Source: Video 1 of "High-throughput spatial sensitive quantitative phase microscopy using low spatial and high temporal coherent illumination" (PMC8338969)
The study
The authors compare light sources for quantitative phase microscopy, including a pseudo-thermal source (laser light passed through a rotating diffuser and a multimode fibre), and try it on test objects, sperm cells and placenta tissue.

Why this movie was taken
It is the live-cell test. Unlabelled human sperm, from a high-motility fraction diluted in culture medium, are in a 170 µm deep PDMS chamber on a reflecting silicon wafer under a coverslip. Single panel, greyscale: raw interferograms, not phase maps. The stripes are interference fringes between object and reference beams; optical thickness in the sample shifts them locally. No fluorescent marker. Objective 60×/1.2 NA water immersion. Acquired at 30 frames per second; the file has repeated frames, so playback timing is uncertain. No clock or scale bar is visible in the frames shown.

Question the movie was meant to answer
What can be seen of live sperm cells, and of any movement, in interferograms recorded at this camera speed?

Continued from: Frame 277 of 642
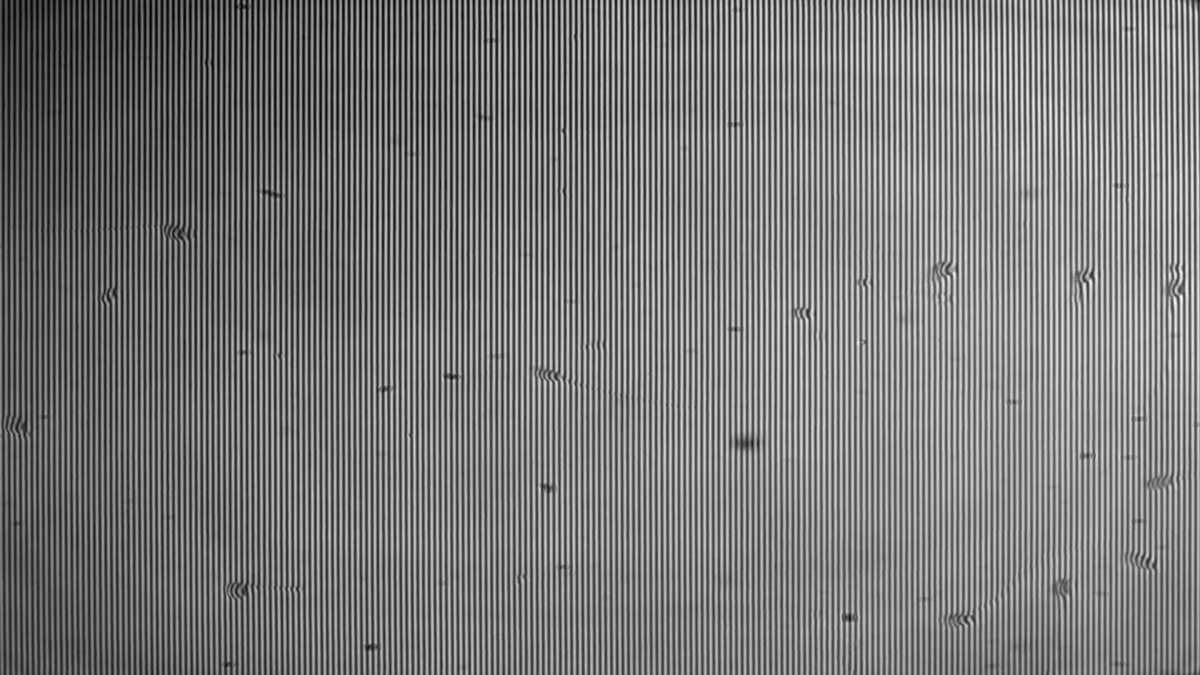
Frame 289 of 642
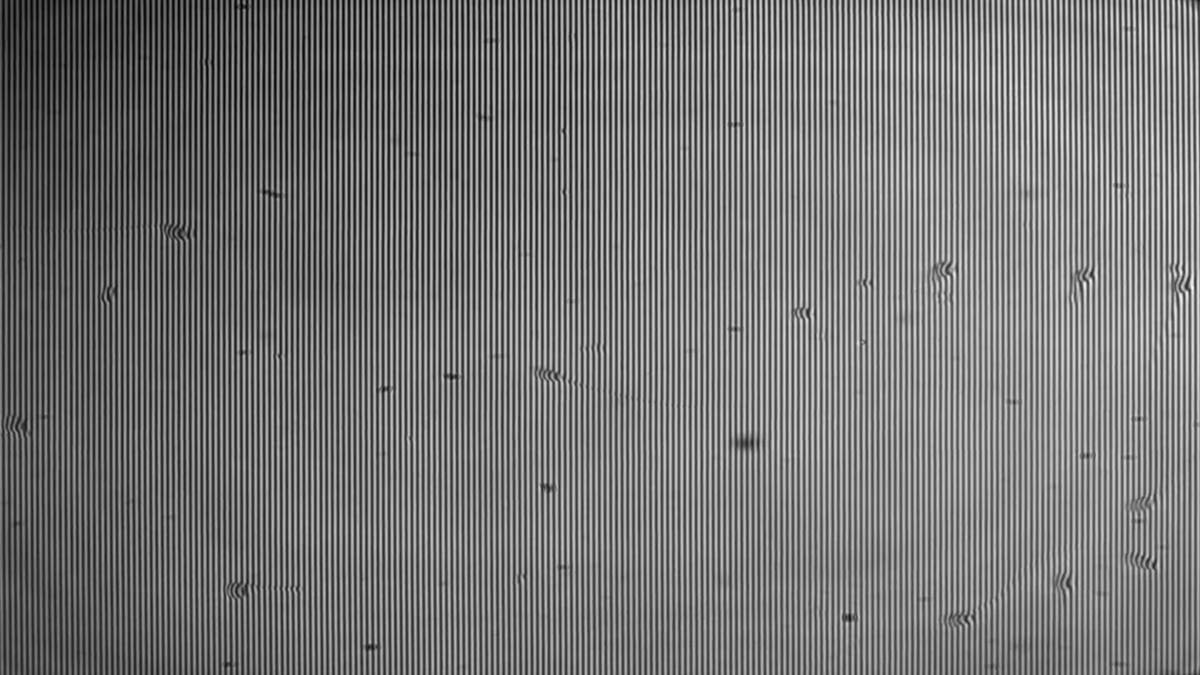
The newcomer keeps swimming under its own power, gaining a little over one head length left and down and closing on the stationary sperm below it. It zigzags: its head first drops as it narrows, then pushes left as it elongates and fades, then narrows again, and finally descends with a slight swing back to the right. The elongated form again appears when the head points along the leftward course, as in the weaving sperm, so the zigzag is mainly a side-to-side swing as the tail beats; a flat head may roll at the same time. This slow-looking alternation could still be an undersampled, faster beat rather than the true rate.

The right-edge swimmer still climbs, by about a fifth of a head length, while its head rocks right beside the small round body, with its tail trailing below. It may be steering past or be slightly hindered, but that body does not move, so contact remains unproven. The lower-right cell reshapes from broad to narrow with a small upward gain, still beating to little effect. The central cell and other stationary heads hold position.

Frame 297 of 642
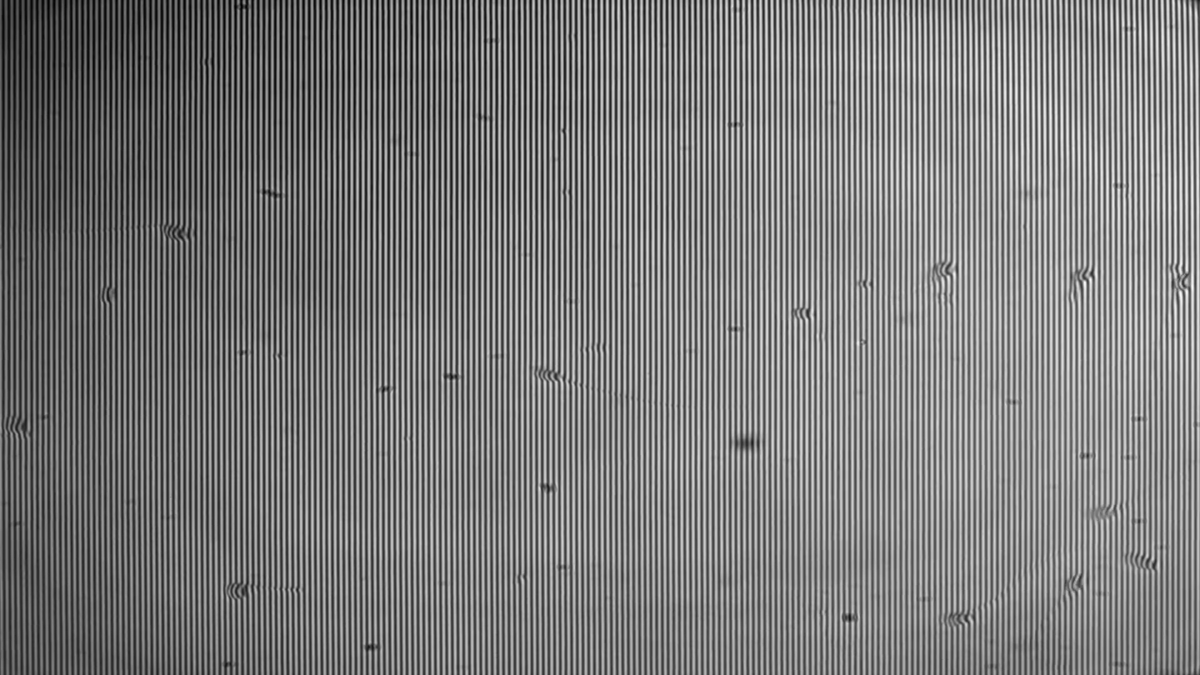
The newcomer keeps swimming and clears the stationary sperm below it, gaining about one head length leftward. Most of this comes early, as its head pushes left and slightly up; it then mostly drops, with little further leftward gain. Its head stays elongated for most of the run but strengthens and fades, so elongation and visibility do not change in lockstep. Small shifts in depth, tilt or roll probably contribute alongside the side-to-side swing. That neighbour does not move as it passes, so nothing suggests contact.

The lower-right cell's narrow head shifts right by about a third of a head length and broadens into a tilted form, with a curved tail trace below and to its left. With no clear climb, this is probably flagellar rocking that yields little progress. The right-edge swimmer, which had just rocked right, swings back slightly left beside the small round body as its tail trace fades, and still gains about a fifth of a head length. It is still beating and creeping past. The central cell and most others stay put.

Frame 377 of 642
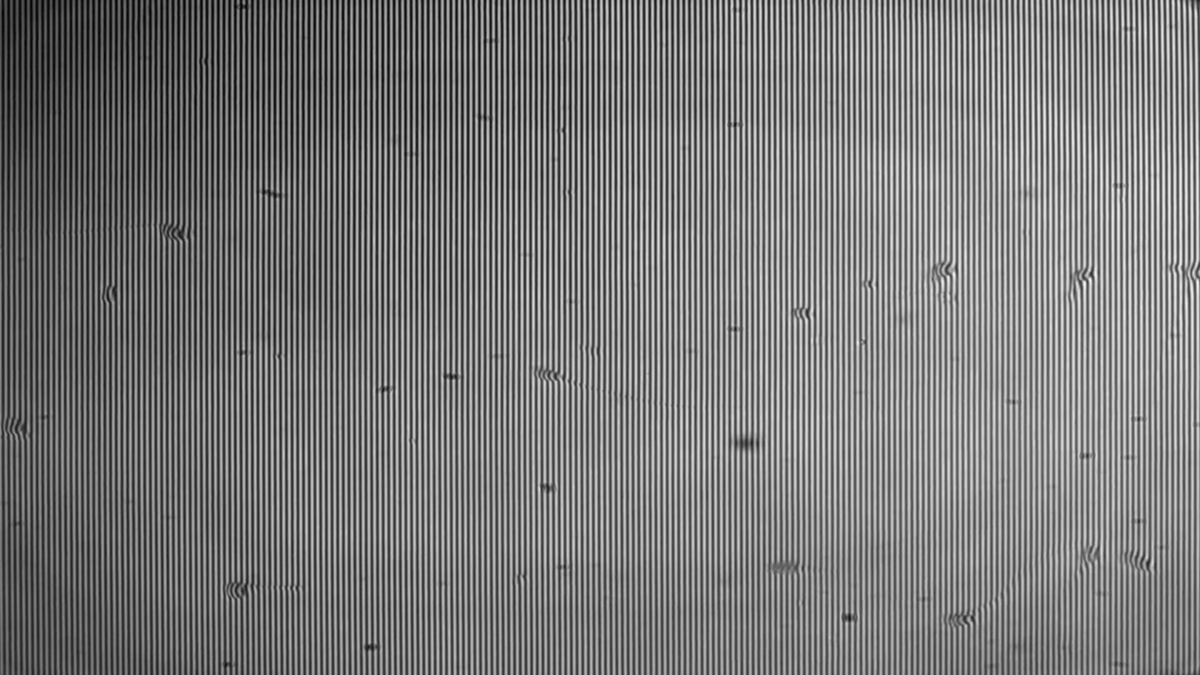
The newcomer is now the clearest progressive swimmer: it travels about nine head lengths left while drifting down by about three, in nearly even steps along an almost straight path. Sustained flagellar thrust probably averages out the smaller zigzags seen earlier. Its head stays mostly elongated, once tilted and more compact, and its fringe distortion alternates between strong and faint without progress stopping. That fits continued rolling or rocking with small depth changes. The faint tail trails behind to the right.

The right-edge swimmer slows briefly beside the small round body, then shifts from below it around to its right, reaching the border. That body does not move, so the cell probably slips past, though contact or a difference in depth cannot be excluded. The lower-right cell also regains ground, climbing nearly one and a half head lengths and veering right. Its tail now shows as a thin curve ending in a rounded knob about four head lengths behind the head, probably a coiled or folded tip; that could help explain its weak progress, but the movie cannot prove it. The central cell and most others hold position, leaving motility confined to individual cells.

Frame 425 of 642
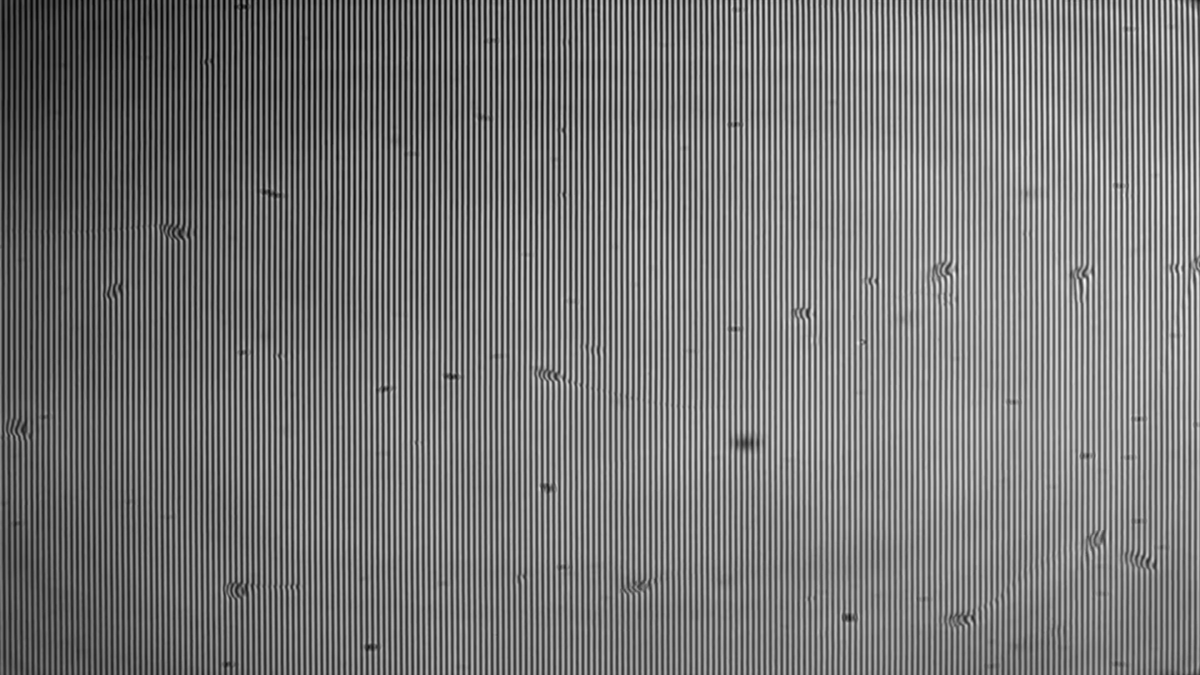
The newcomer keeps driving itself left, gaining about four head lengths and drifting down by about one, but its progress is less even than in its long straight run. Its first four strides are large, then it nearly pauses before advancing again, while its head stays elongated but changes in tilt and strength. Sampling different phases of the head swing exaggerates that pause; averaged over the swings, its pace is about a quarter lower than before, so thrust or heading may have dipped slightly.

The lower-right cell climbs about three quarters of a head length, with its head swaying sideways, broadening and narrowing, while its knob-ended tail takes a different bend from sample to sample. The right-edge swimmer edges upward at the border, partly out of view, while the small round body beside it stays put.

To the left of that pair, another non-travelling head holds its place while a short, stiff trace beneath it turns from lower left to straight down. The turn is slow and smooth, by little more than ten degrees, with no bending between samples. In other work, live sperm tethered by the head revolve while their tails beat visibly [PMC5680276]; without such a beat, thermal motion or weak local flow could turn this cell about its attachment, so its viability is open. The central cell's head and tail remain still.

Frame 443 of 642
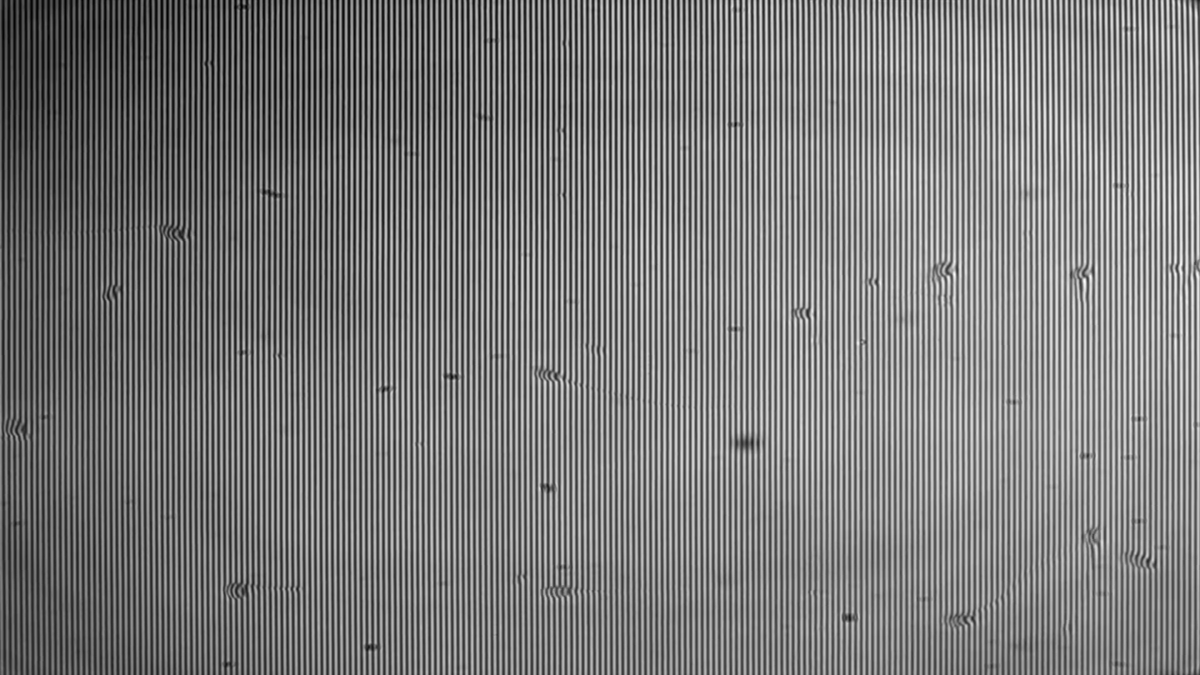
The newcomer is still swimming left under its own thrust, and its pace has recovered, so its earlier near-pause was not the start of a lasting slowdown. It gains about two and a half head lengths, with strides varying by about twofold and no stop. Late on, its head dips and tilts, then returns to its former line, elongated, with a short, faint tail trace behind. Such a brief sideways excursion fits a head rocked by the flagellum around a steady average course, although these samples still cannot give the beat frequency.

The lower-right cell's head narrows and shifts slightly left with hardly any climb, so it has fallen back to rocking with little progress. The right-edge swimmer remains at the border without clear advance.

At upper left, a head and the faint, straight tail trailing leftward from it stay in place, as do the central cell's. Both are probably immotile or firmly attached. The pivoting cell near the right edge differs only in that it can turn slowly about its attachment.

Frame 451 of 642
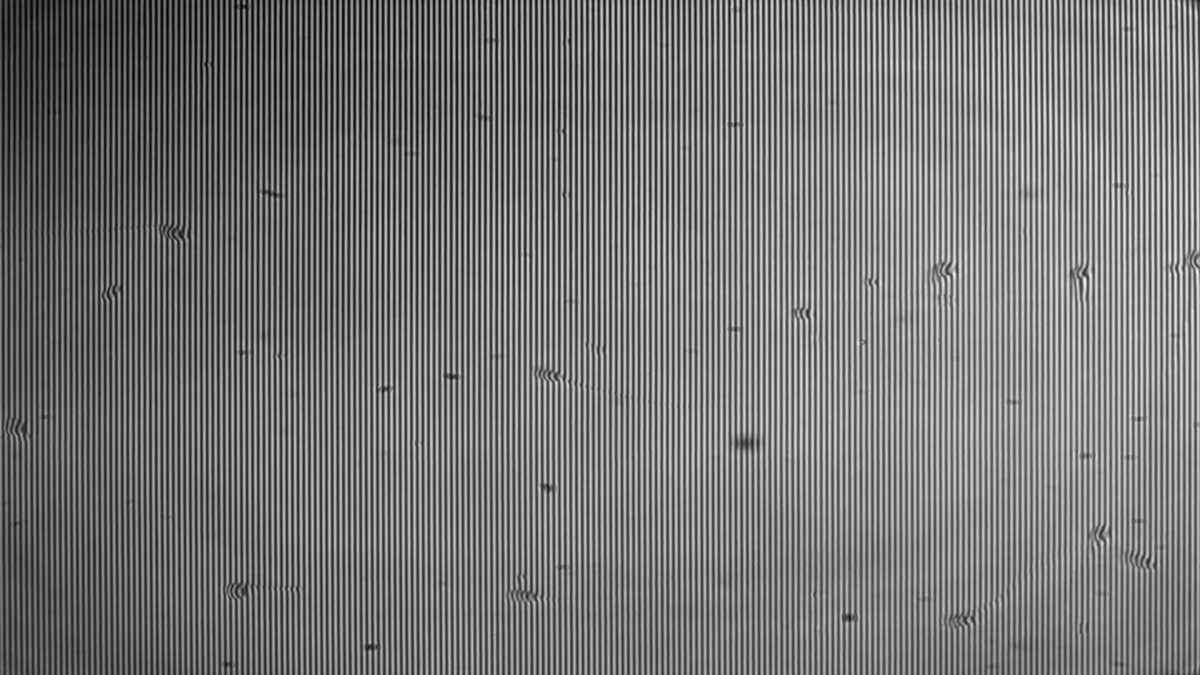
The newcomer is still thrusting left, gaining roughly one head length while its head again dips, tilts and swings partly back up. This repeats the excursion in the last interval, so it supports a head rocked by the flagellum around a steady course rather than a turn. The head remains elongated, with a short, faint tail behind, as it comes just beneath a small fixed mark. Single-frame steps are as large as some longer ones, as repeated frames could cause, so its pace and beat rate cannot be read from them.

The lower-right cell's narrow head swings right by about a quarter head length and broadens with little climb. The knob at the end of its tail, well below, also shifts right, so the whole cell is swaying. The right-edge swimmer edges up and slightly inward, bringing more of its head into view, so it is still weakly progressing.

The upper-left and central cells keep both head and tail in place, which strengthens the case that they are immotile or firmly attached.

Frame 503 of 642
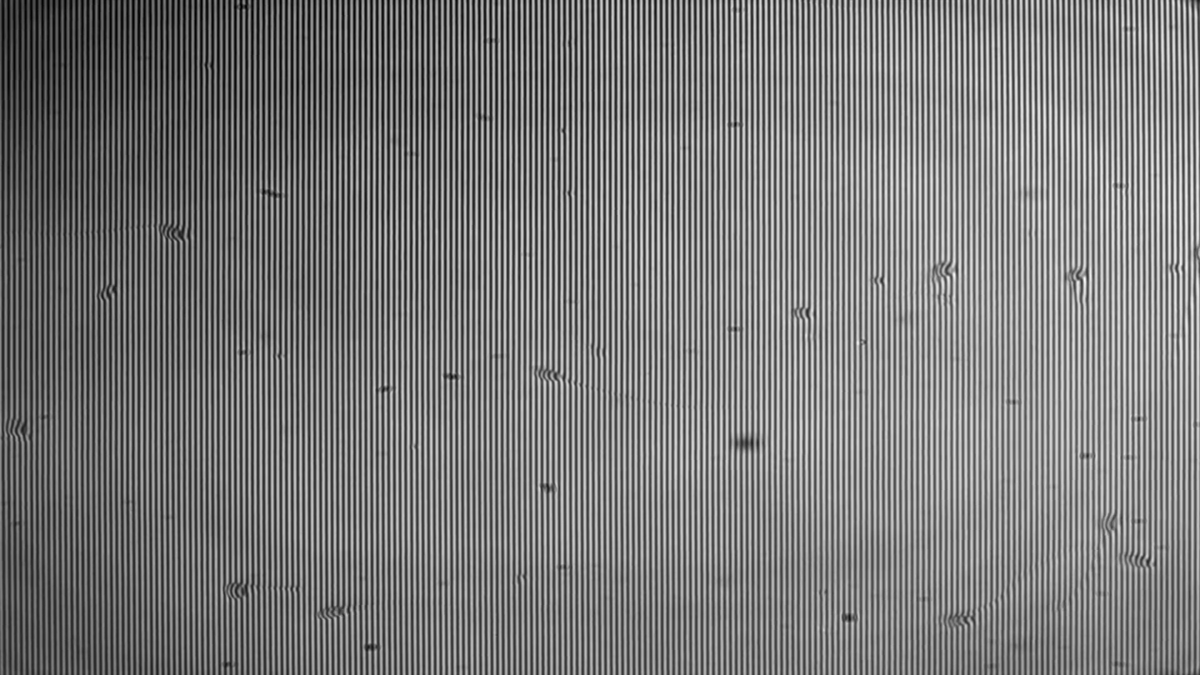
The newcomer recovers from another brief stall and keeps swimming left, so sustained flagellar thrust still outlasts the changes in its stride. It gains between five and five and a half head lengths. After a normal first stride its head dips by about half a head length with little forward gain, then it makes four large, fairly even strides. The dip is not fully undone, so it shifts the path slightly. The cell now nears the tail of the stationary lower-left sperm.

The lower-right cell climbs about two thirds of a head length, its head alternating between narrow and broad while its curved, knob-ended tail shows behind it. The right-edge swimmer's head slips almost wholly out of view, but its tail still trails down along the border.

The pivoting cell's trace turns slowly on toward lower right as its head tips slightly left, still without a visible beat, so it may be rocking passively on its attachment. Small specks wander, some rightward and some leftward, as Brownian particles would, so no shared drift explains the newcomer's fast travel. The central cell remains fixed, probably attached.

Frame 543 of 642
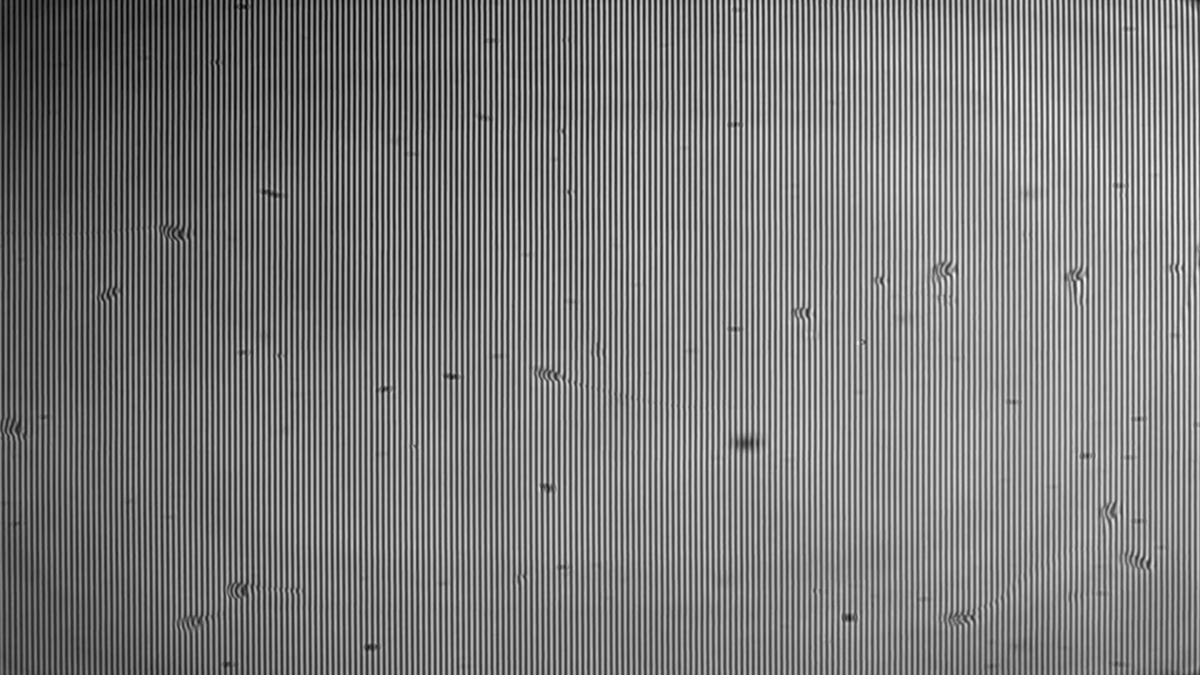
The newcomer keeps swimming left and slips beneath the stationary lower-left sperm, gaining about four head lengths. After a normal first stride it almost stalls as its head dips, then regains an even pace and slows slightly only at the end. This stall-and-recover pattern again fits sampling different phases of the head swing, because its pace averaged over several swings varies much less. Its head narrows directly below the neighbour, then elongates again beyond it, probably through swinging, rolling or tilting. The neighbour's head and straight tail do not shift, so nothing suggests the cells touched or tangled.

The lower-right cell climbs about half a head length, mainly early, then sways in place while its tail's knobbed end swings sideways, so its beating still yields little progress. The right-edge swimmer's head is almost wholly hidden partway through, but its tail remains along the border, so the cell has not left. The pivoting cell's trace rocks by only a few degrees, and the far-left rod turns slowly in place, probably as a tumbling particle. The central cell remains fixed.

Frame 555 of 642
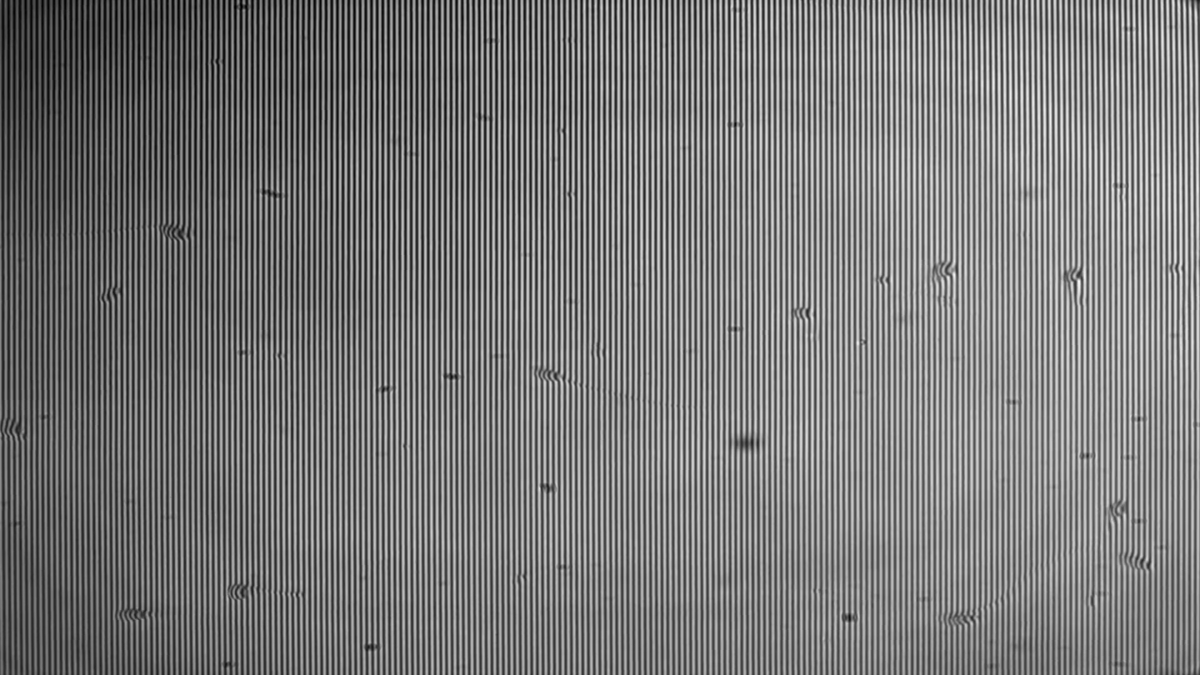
The newcomer keeps swimming left under its own thrust and is now clear of the lower-left sperm, gaining nearly two head lengths while rising slightly. Its strides are uneven: a large first one, two shorter ones, two large again, then almost none. The head bobs up and down and changes tilt along the way, and the bob repeats about every seven to eight frames. This still fits a flagellum rocking the head around a steady course rather than fading thrust, though a faster beat sampled too slowly could show the same apparent repeat.

The lower-right cell's head sways right by about a third of a head length and becomes more compact without climbing. The faint mark below and to its left is the knobbed end of its tail. The pivoting cell's head shifts slightly left while the trace beneath it stays in place, a small passive-looking rock. The right-edge swimmer is still there, its tail along the border: part of its head shows, strongest midway, then disappears, as rocking there would produce. The central and lower-left cells remain fixed.

